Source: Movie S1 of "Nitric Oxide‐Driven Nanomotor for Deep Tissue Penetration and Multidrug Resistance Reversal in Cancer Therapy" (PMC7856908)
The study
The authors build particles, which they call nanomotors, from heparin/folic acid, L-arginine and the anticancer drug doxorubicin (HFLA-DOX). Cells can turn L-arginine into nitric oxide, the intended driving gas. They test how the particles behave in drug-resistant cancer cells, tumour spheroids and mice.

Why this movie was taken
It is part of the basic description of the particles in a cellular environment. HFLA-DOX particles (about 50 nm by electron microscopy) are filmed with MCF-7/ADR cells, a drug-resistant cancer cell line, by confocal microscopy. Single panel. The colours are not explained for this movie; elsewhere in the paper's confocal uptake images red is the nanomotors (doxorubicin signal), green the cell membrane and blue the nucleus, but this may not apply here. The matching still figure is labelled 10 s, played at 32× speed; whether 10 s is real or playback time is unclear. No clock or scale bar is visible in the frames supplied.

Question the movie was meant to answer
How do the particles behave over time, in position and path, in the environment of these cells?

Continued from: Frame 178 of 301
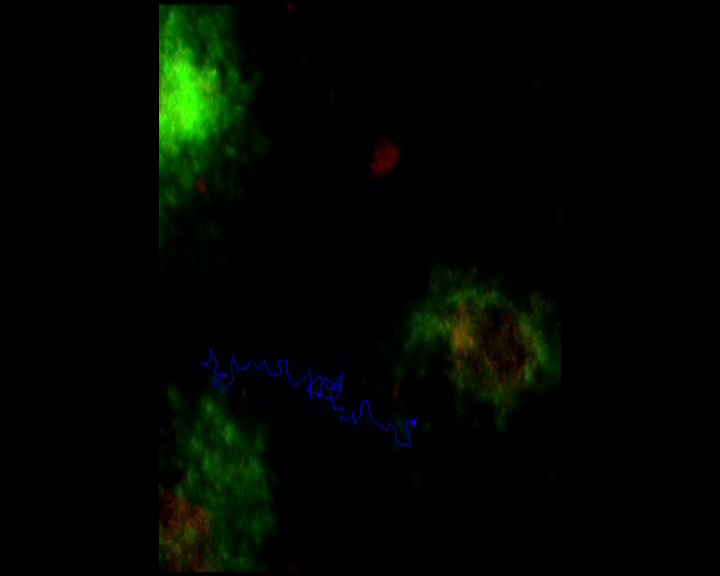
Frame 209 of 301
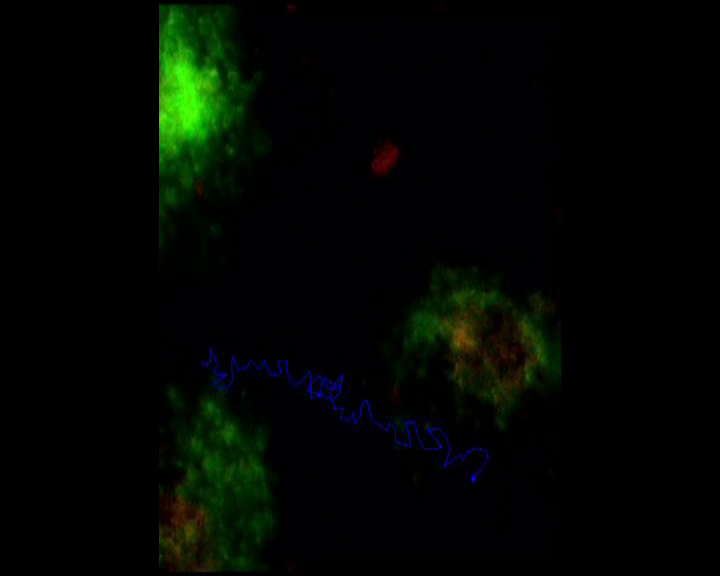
The tracked HFLA-DOX particle, or cluster, passes below the doxorubicin-positive cell without stopping there, so its swing back toward that cell was not an arrival. The mark swings out, back and out again, makes a longer run past the cell's lower protrusion, then turns away into open medium. It gains about twelve mark-widths, slightly more than in the previous interval, in a broadly similar onward direction.

This strengthens drift over confinement and weakens attraction to this cell. Slow flow or biased nitric oxide propulsion remain possible. Since the start, it has travelled somewhat more than two cell widths, perhaps 30–40 µm if the cell is of typical size. If the movie plays at 32×, that took about three minutes, in which a free 50 nm particle should spread nearly 100 µm and leave focus many times over. The tracked object would then be moving too little for a free single particle, and would more likely be a larger aggregate or a hindered particle. If instead the roughly 6 s of playback were real time, this distance would be unusually far for diffusion alone.

No doxorubicin spot is clear at the head, so this stretch rests on the mark. The margin spot, probably attached, the free clump and the cells' doxorubicin patches stay in place, with no sign of new uptake.

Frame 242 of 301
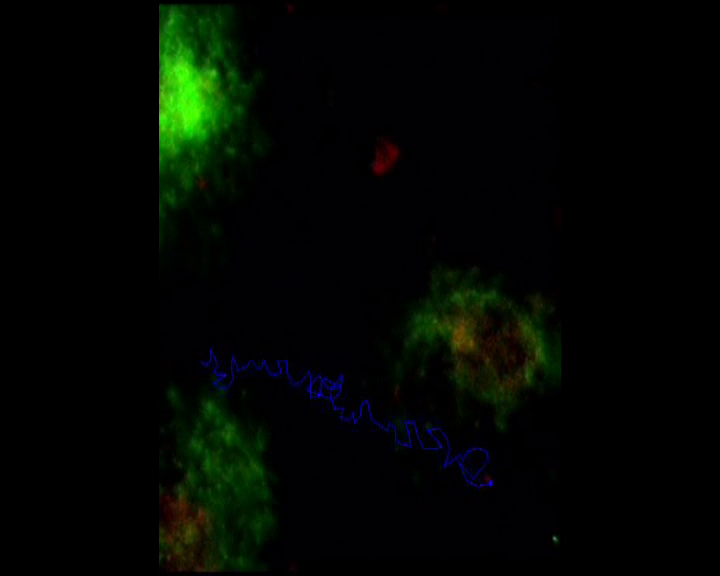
The tracked HFLA-DOX particle, or cluster, loops back and then resumes its onward course, ending only about three mark-widths beyond its last position. The mark first vanishes with no doxorubicin spot at its end. A spot then appears farther back along the path, and the mark returns beside it, closing a loop. From there the spot moves outward past the opposite cell in short steps, and the mark ends next to it.

The last two matches make this outward movement credible as real particle motion. The backward leap is less secure: the tracker may have linked a second particle coming into focus, which would make the long drift I described partly a join of different particles. A true reversal would fit diffusion over slow drift, or reorienting nitric oxide propulsion.

Another doxorubicin spot appears between the free clump and the opposite cell, shifts slightly toward that cell and fades, probably leaving focus. The margin spot and the cells' doxorubicin patches stay in place, so uptake is not shown.

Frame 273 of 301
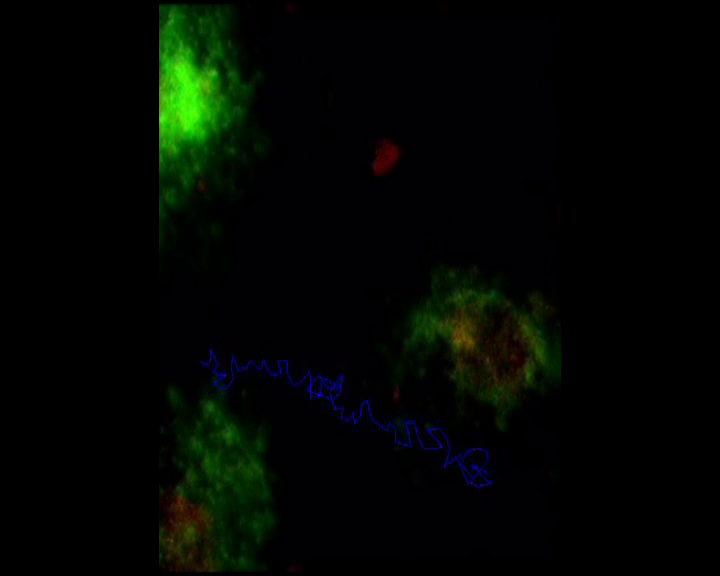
The tracked HFLA-DOX particle, or cluster, stops advancing and turns back into the loop it made beyond the opposite cell. Spot and mark first disappear together. A doxorubicin spot then reappears inside the loop with the mark at its edge, and shifts about its own width outward again. After that the spot is lost and the short, folded path stays unchanged, probably because the particle left focus rather than stopped.

A second reversal here weakens steady flow or sustained thrust as the explanation for the whole path. Diffusion over weak drift, or nitric oxide propulsion that keeps reorienting, still fits. The gap in fluorescence means another particle could have been linked into the track.

Above the opposite cell, another doxorubicin spot moves away from that cell before vanishing, which does not support attraction to it. The margin spot, free clump and cells' doxorubicin patches stay in place, so no new uptake is evident.

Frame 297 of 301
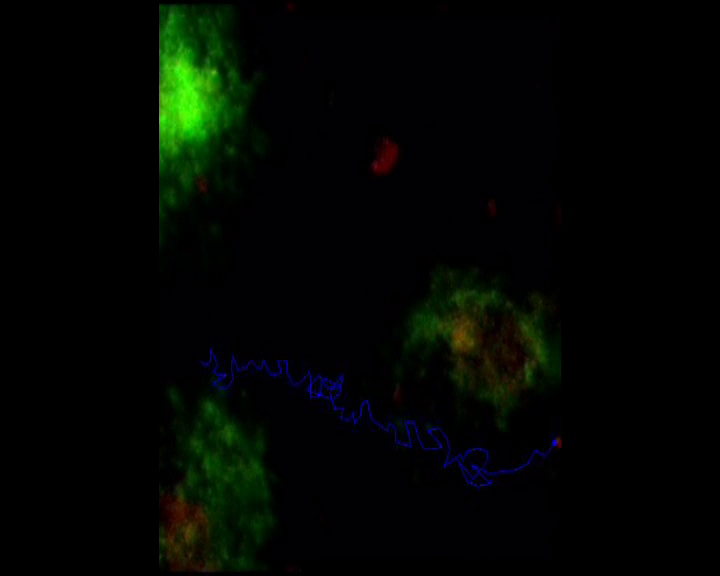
The tracked HFLA-DOX particle, or cluster, leaves its loop and resumes the onward course, passing the opposite cell to the edge of the field without turning into it. After a long gap without fluorescence, the mark returns at the loop's edge, little more than its own width from where it was lost, and then makes a long outward stride onto a bright doxorubicin spot. Return so near the old position makes continuity plausible, though another particle could still have been linked there. The spot then stays at or beside the end of the path in every renewed image: it steps sideways toward the cell, then outward to the field edge. Like the earlier loop, this is a stretch that the fluorescence supports well.

The last reversal was therefore temporary, and drift with interruptions describes the whole path better than trapping. Slow flow with diffusion, biased nitric oxide propulsion or chance could each produce it. Another spot, in the medium above the cell, shifts slightly in a different direction, so shared flow gains no support. One track, without known timing or an L-arginine-free comparison, cannot show propulsion. The cells' doxorubicin patches do not redistribute, so no new uptake is evident.

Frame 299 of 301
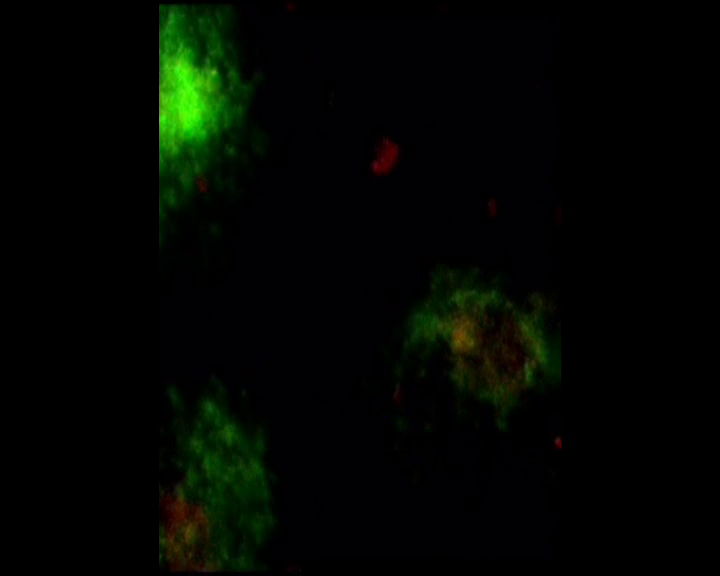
The HFLA-DOX particle, or cluster, at the end of the path keeps its place at the edge of the field beyond the opposite cell, while the whole drawn path and its mark vanish at once. This settles that the path was an added track, since a fluorescent trail or shed material would not disappear in one step and leave the particle behind. With it gone, no nuclear signal is visible in any cell, so that channel served only the track here.

The exposed spot confirms that a real doxorubicin-carrying object lies where the track ended, but it does not show that the same object made the whole journey, because fluorescence was lost at several points. Its stillness is not a result: the fluorescence is not renewed after the previous frames, so neither a stop nor loss of nitric oxide propulsion can be inferred. For the same reason the unchanged margin spot, free clump and doxorubicin patches add no new evidence about uptake, drug release or efflux.

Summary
Drug-resistant MCF-7/ADR cells share medium with HFLA-DOX particles, whose L-arginine cellular nitric oxide synthases can oxidise to nitric oxide. Neither gas nor enzyme activity is imaged.

A drawn track follows one doxorubicin-positive particle or small cluster. From frames 52 to 77 it folds back and forth beside a membrane-labelled cell. It crosses much of the gap to the opposite cell by frame 108, loops by frame 139, and resumes onward to frame 178. It passes that cell by frame 209, reverses around frames 217–273, and reaches the field edge by frame 297. The track disappears at frame 298, exposing a doxorubicin spot at its end. The fluorescence is renewed only every fifth frame, while the track gains up to three positions in that time, so many drawn positions cannot be checked.

Net travel is nearly three cell widths, by drift with interruptions. The cells' doxorubicin patches and the free clump stay in place, so the field does not drift, and no new uptake or drug release is evident. Real times are uncertain. At the 25 frames per second usual for this picture format, the imaged part lasts 10 s, so 10 s is probably playback time, and 32× would make it a little over five minutes.

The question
The movie answers this partly. One tracked particle or cluster moves irregularly but ends far from its start: it folds locally (frames 52–77), makes long onward runs (77–108 and 147–209), and pauses, loops or reverses between them (108–139 and 209–273). Over a few positions its mean squared displacement grows like a random walk; over tens of positions it grows faster, as random steps on a slow drift would. Equal steps turning at random would rarely carry it this far (well under 1%), though a track chosen for display is not a fair sample. Fluorescence supports the track best at frames 142–152, 217–242 and 277–297; elsewhere it is often lost, so different particles may have been joined.

The cause is not answered. Slow flow or biased nitric oxide propulsion could supply the drift; other spots do not all share its direction. If the 32× scale is right, the steps are much too short for a free 50 nm particle, suggesting a larger aggregate or hindered motion. The study's companion control with nitric oxide synthase inhibitors shows tracks confined to about a fifth of a cell length or less over 30 s, but it uses bright-field imaging and particles without doxorubicin, which may be stuck. Related L-arginine particles reportedly moved in MCF-7 culture but only by Brownian motion in plain water (PMC6393443). A verdict needs a known time scale and many tracks, with and without inhibitor, in the same imaging mode.

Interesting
1. The opposite cell holds a concentrated doxorubicin patch beside a zone with little membrane signal and weaker, diffuse doxorubicin, possibly the nucleus. Both persist from frame 52 to 297, dimming slightly. Drug may be sequestered in endosomes or lysosomes, which could limit its access to DNA; in MCF-7 cells selected for doxorubicin resistance, drug moves from the nucleus to lysosome-rich perinuclear regions (PMC5043608). Confidence in the patch is high; in its compartment, low. Z-stacks with lysosomal and nuclear dyes, plus efflux inhibitors, would test this.

2. Small doxorubicin spots at the margin of the opposite cell and on the brightest cell jitter by about their own width but stay put while the tracked object travels. They may be tethered to receptors or pericellular matrix. Confidence is moderate for retention, low for mechanism. Displacement analysis with excess free folate, or after matrix digestion, would separate these.

3. The free clump, far larger than a 50 nm particle, changes outline slightly without moving. It could be particles aggregated by medium proteins, or cell debris loaded with drug. Confidence is high that it is not a single particle, low on identity. Sizing particles in medium, with and without serum, and staining clumps for DNA and membrane would distinguish these.

